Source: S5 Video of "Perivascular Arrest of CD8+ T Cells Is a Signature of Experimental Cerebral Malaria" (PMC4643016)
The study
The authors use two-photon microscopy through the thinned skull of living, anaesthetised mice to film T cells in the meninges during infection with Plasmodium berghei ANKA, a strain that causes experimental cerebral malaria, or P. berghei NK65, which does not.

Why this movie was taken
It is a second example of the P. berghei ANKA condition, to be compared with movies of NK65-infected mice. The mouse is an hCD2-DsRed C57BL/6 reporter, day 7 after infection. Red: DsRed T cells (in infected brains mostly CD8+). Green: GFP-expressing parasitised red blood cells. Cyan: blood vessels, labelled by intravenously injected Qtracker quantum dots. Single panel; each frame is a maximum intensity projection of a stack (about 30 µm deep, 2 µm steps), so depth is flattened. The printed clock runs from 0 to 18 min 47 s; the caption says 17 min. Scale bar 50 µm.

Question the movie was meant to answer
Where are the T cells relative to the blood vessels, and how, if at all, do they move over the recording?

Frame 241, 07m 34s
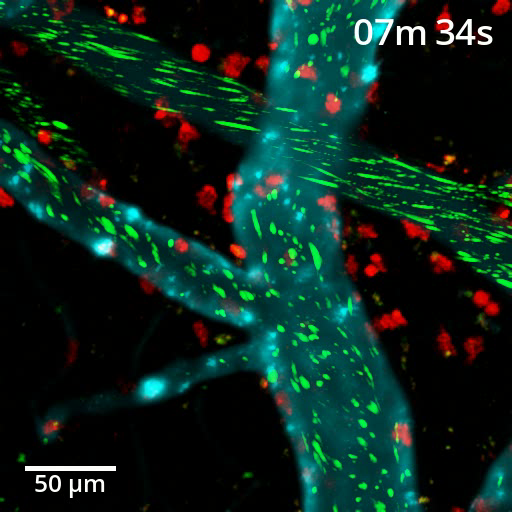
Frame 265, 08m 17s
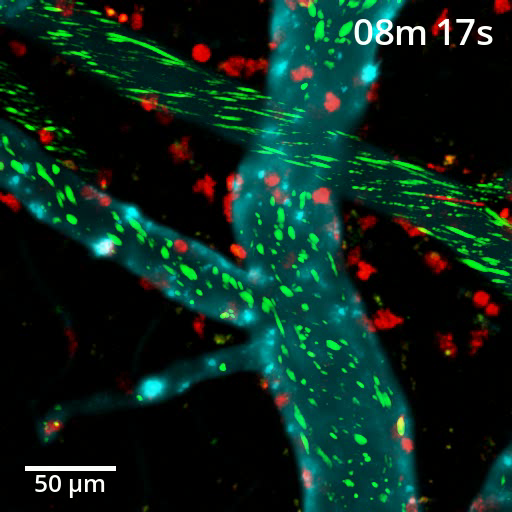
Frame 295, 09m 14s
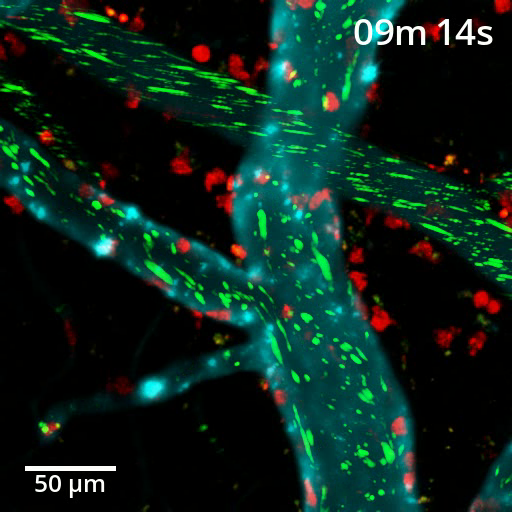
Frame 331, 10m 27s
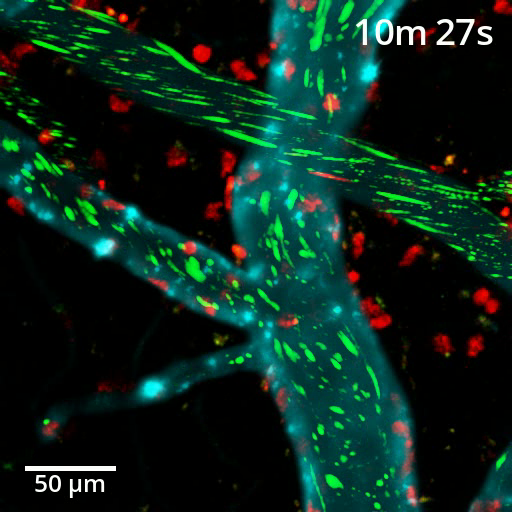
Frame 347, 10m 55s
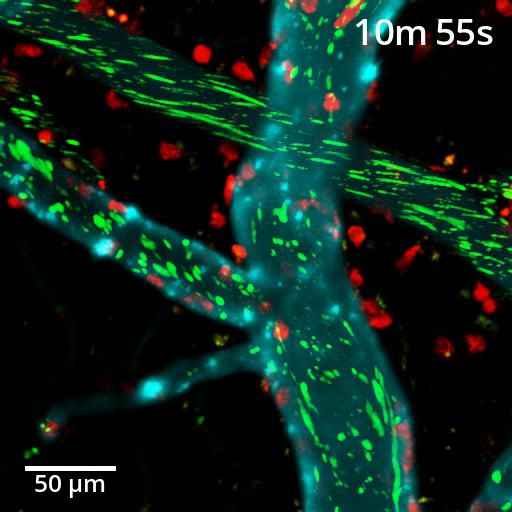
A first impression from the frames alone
T cells over the side-branch lumen repeatedly creep toward the venule and are lost near the mouth. Seen: the round cell first clear at 06m 51s creeps toward the venule and is gone by 10m 55s; a dimmer cell creeps the same way; the junction cell followed from 09m 14s is gone by 11m 24s; late round and dim cells again shift toward the venule, and the nearest is gone by 18m 47s. Tissue T cells show no comparable shared heading. Inference: a common heading followed by abrupt loss suggests luminal crawling, perhaps with the flow, and detachment where the flow changes at the junction. This could separate luminal from outer-wall cells despite the projection. The number of events is small.

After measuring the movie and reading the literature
Some T cells briefly stick inside brain veins
In a malaria-infected mouse's brain vein, a few T cells appear suddenly, creep toward a larger vein and vanish, but about as many cells over the same branch move the other way, and the disappearances are not confined to the junction.

The claim needs measured flow, depth and an intravenous label, and none can be had from this projected movie. The test that could be run, counting headings, went against it. In the side branch 7 longer tracks shift toward the wide venule and 8 away, of 19. Over the whole field lumen tracks divide 16 toward and 27 away, tissue tracks 20 and 30.

The individual events are nevertheless real. The movie has 80 distinct time points 14.3 s apart and no measurable drift. The round cell appears at full brightness in one step, creeps about 8 µm toward the venule in four minutes and disappears in one step. The junction cell does much the same in two minutes, and the late bright cell moves in steps toward the mouth before fading.

Other cells do the opposite. One travels about 64 µm away from the venule in six minutes and then also vanishes in one step. The dim cell the reader followed probably turned near the mouth and went back. Losses range from about 140 µm upstream to just past the mouth, so the junction is not singled out.

Abrupt arrival and departure is commoner over the lumen, 12 of 140 tracks against 1 of 144 in tissue, which suggests that some of these cells are in the blood. The difference holds at a stricter cut-off (8/140 v 0/144) but not at a looser one (19/140 v 10/144, p=0.08), and the 12 themselves split 5 toward and 7 away. Being inside the vessel is an inference. So is the flow direction, which rests on red-cell streak shapes, an assumed scan direction and the vessel being a vein. Why cells are lost is untested.

Brief movers also occur in both NK65 movies opened, but not in the other ANKA movie, so they do not track with cerebral disease in this small set.

The likeliest account is ordinary behaviour of T cells on an inflamed venule. The source paper masks vessel-overlying cells before tracking, plots perivascular tracks only and draws luminal rolling in its model. PMC5131904 already reports luminal crawling, rolling and arrest of CD8 T cells in this disease, and T cells are known to crawl either way under flow in vitro. Nothing firm is left as new.

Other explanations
1. Luminal crawling with flow and detachment at the mouth (first reader). For: junction cell, cell A and the late cell end within about 45 µm of the mouth or just past it. Against: one cell lost about 140 µm upstream; branch headings 7 v 8; abrupt cells 5 v 7. About 0.05.
2. Leaving the imaged depth. For: projection of about 30 µm. Against: full-brightness arrival and loss within one 14 s step, drift nil. Cannot be excluded without slices. About 0.15 for any one event.
3. Tracking or neighbour exchange. For: at t46 a dim neighbour brightens as cell A goes; the late cell may be a hopping cell (105, 150, 199 px at t70-72); the lumen excess depends on cut-off. A hop would still suggest rolling. About 0.15 for any one event.
4. Perivascular cells over or under the vessel. Possible for the longer-lived crawlers, including those going away from the venule. About 0.4 for those.
5. Repeated frames or drift: rejected.

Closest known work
Nearest: PMC5131904 (opened by passages): in the same disease, CD8 T cells arrest, slowly crawl and slowly roll in the lumen of brain vessels and are displaced by anti-LFA-1/VLA-4. Same behaviour; passages read give no heading or junction analysis.
PMC4256476 (opened by passages): leukocytes roll, crawl or attach in venules in ECM; intravenously labelled CD8 T cells crawl at about 3 µm/min.
PMC4102563 (opened by passages): rolling defined as round cells moving with flow; mainly monocytes.
PMC6527389 (opened by passages): CD4 T cells go upstream on ICAM-1, downstream on VCAM-1 in vitro; cites upstream preference in rat meninges.
PMC10151683 (opened by passages): Th1/Th17 rolling and arrest in leptomeningeal vessels in EAE.
Left as new: nothing firm; only that both headings occur in one branch of one movie.

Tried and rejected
Common heading: rejected (branch 7 v 8, lumen 16 v 27). My own earlier idea that brief cells drift downstream everywhere: rejected (5 v 7). Junction-specific loss: rejected by positions. Shuffling the time order gave about half of tracks abrupt in both lumen and tissue, so no bias from the masks is seen, but it is not a useful chance rate. Lumen excess fails at cut-off 0.4. Automatic following of the away-moving cell from t30 locked on a bright still neighbour, so its landing is not used. First pass on S7 failed and was redone. Missing and not runnable here: measured flow, depth slices, intravenous label. No strain comparison is drawn from three movies.

